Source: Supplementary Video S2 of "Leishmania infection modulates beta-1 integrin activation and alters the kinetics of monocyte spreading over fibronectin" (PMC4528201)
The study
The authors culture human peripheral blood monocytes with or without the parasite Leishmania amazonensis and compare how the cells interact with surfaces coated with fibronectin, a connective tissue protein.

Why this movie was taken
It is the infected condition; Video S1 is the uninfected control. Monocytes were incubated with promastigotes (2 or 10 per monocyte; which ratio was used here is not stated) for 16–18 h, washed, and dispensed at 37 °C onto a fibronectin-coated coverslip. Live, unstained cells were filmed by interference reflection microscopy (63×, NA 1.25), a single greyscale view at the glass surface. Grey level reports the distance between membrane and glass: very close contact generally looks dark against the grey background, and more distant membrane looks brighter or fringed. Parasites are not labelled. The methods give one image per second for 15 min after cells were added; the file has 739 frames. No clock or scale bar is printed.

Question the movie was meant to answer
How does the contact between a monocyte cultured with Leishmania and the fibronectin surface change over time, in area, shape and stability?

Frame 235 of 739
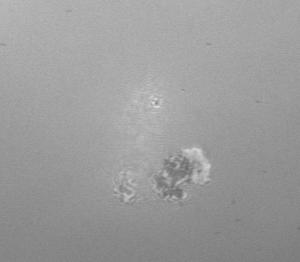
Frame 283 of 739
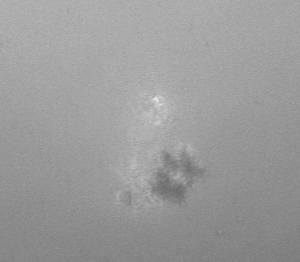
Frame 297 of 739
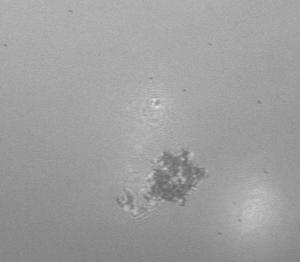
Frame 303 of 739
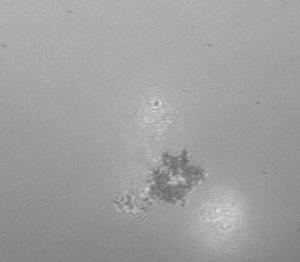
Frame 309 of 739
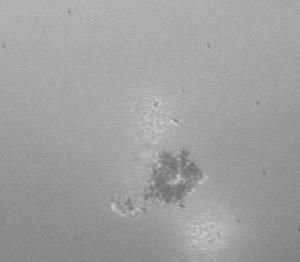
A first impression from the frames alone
The longest-held position is a non-dark point with a beaded thread-like line on its far side. Seen: a small ringed spot appears by about 232 and stays almost in place to about 717, while the dark footprint spreads, perforates and mostly withdraws. From roughly 337-359 a short, faint, one-sided row of dots extends from it away from the footprint, and recurs in many later sampled frames (for example 401, 443, 570, 717). The notes mention the spot but not this row. Known: a thin filament tilted relative to the glass can give alternating bright and dark beads in interference reflection. Inference: the spot may be the anchor or tip of a sloping tether, retraction fibre or promastigote flagellum, so the steadiest hold may be thread-like and would be missed by measuring dark area alone.

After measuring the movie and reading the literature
A faint sloping thread beside a failing foothold
In one monocyte cultured with Leishmania, a faint beaded line, probably a thin thread sloping up toward the cell, keeps an almost fixed outer end on the glass while most of the cell's dark contact withdraws.

Only one such row was seen, on one cell, and the tests that would identify it (second wavelength, membrane and parasite labels, uncompressed frames) cannot be run. A focus test was inconclusive.

A monocyte cultured with Leishmania settles on fibronectin, forms a dark patch of close contact, and loses most of it: the patch peaks at frame 329 and ends at 12% of that area. The first reader noticed a ringed spot away from the patch, with a faint row of dots on its far side, and proposed that the spot anchors a thread.

The row is real. In registered, averaged frames a narrow chain of alternating beads runs about 27 pixels from the spot to a dark outer point, from about frame 311 to 721. It exceeds parallel control lines and occupies one narrow sector around the spot. It is not a mark on the glass: the outer point is at noise level in frames 1-100, when specks are clear, and emerges by about 141-180.

The reading needs turning round. The spot moves about 3 pixels and breaks up near 725-731. The outer point does not follow its vertical motion: artificial marks made to do so gave larger ranges than observed, though the widest tracking window separates the two poorly. The outer point is present again at the end. Nor is the spot plainly non-dark: from frame 287 its core is slightly darker than glass.

Some results count against this. The outer point fades to noise in three stretches, drifts sideways about 1.4 pixels in the same direction as the spot, and is not the sole survivor, since a residual dark patch also remains.

I infer, without proof, a thin process touching the glass at its outer tip and rising toward the cell, with beads as interference orders. A retraction fibre, filopodium or tether is most likely. A flagellum, or material left on the glass, remains possible.

The paper reports area and small unstable contacts, not threads. Its micrographs show fine filaments, notably on uninfected cells with VLA-4 blocked. The uninfected movie, two cells, showed no comparable row by a weak screen, so nothing can be said about infection. Remote anchors are known for neutrophil tethers, VLA-4 anchored monocytic tethers and retraction-fibre tips. What is new is only the setting. The modest lesson is that dark contact area can overlook small, thread-like attachments.

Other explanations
1. Promastigote flagellum held by the cell or stuck to glass (about 0.12). For: infected condition; thread-like; a separate bright curved rod near (170,120) at about 311-400. Against: no beating seen, but slow frame rate limits this; cells were cultured 16-18 h and washed. Untested: no parasite label.
2. Deposited membrane trail or debris lying on the glass, not a thread carrying load (about 0.10). For: the outer point fits it, appears where the cell had been and outlasts the spot. Against: regular alternating beads linking it to the spot.
3. Diffraction or defocus ringing from the spot (about 0.07). For: the spot is ringed, and beads nearest it (y 94-98) may be its rings; the shared x drift. Against: confined to about one 15 deg sector; the outer point does not follow the spot in y and remains after it breaks up. The focus test cannot decide.
4. Compression or scan-line artefact (about 0.05). For: fine horizontal striping around bright cell areas. Against: narrow, oblique, longer than one compression block, absent in parallel control lines. Original data were not available.
5. Coverslip scratch or speck (about 0.01). Against: absent in focused frames before about 140.

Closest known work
Nearest: PMC8230032 (opened by passages), review of neutrophil tethers. Tether anchor points appear as dots close to the coverslip up to 16 micrometres behind the cell, bear load, and can leave pieces behind. Same: thin leukocyte process with a remote anchor. Differs: flow, selectins, fluorescence footprinting, no parasite.
PMC3656870 (opened by passages): THP-1 monocyte tethers anchored by high-affinity alpha4beta1 (VLA-4) on VCAM-1, by AFM. Same: monocytic cell and the integrin the source studies. Differs: pulled by force, not fibronectin or Leishmania.
PMC10165398 (opened by passages): rounding HeLa cells leave retraction fibres whose tips stay in mitosis and slip after Accutase. Same: tip stays as footprint withdraws. Differs: cell and trigger.
PMC10416637 (opened by passages): Leishmania-infected phagocyte migration; searched words gave only general filopodia background.
PMC7281675 (opened by passages): platelet spreading by IRM with filopodia; no sloping thread in passages read.
Left as new: only the setting, one Leishmania-exposed monocyte on fibronectin seen by IRM without flow.

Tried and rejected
Fringe travel by phase tracking: slipped by many pixels, control coherence 0.06-0.55, so no bead motion is claimed. Generic beaded-row filter: stronger on specks than on the row (0.64-0.79 at the row), used only as a weak screen of S1. Matching the area curve to Fig. 5C for a pixel size: the movie falls to 12% of peak while the printed trace stays higher, so no scale adopted. First claim that the outer point is the 'last hold': dropped, because a dark footprint patch also remains at the end. First stability figure (0.9 px) was window-limited, so it was rechecked by injection. Gain-boosted first view saturated.

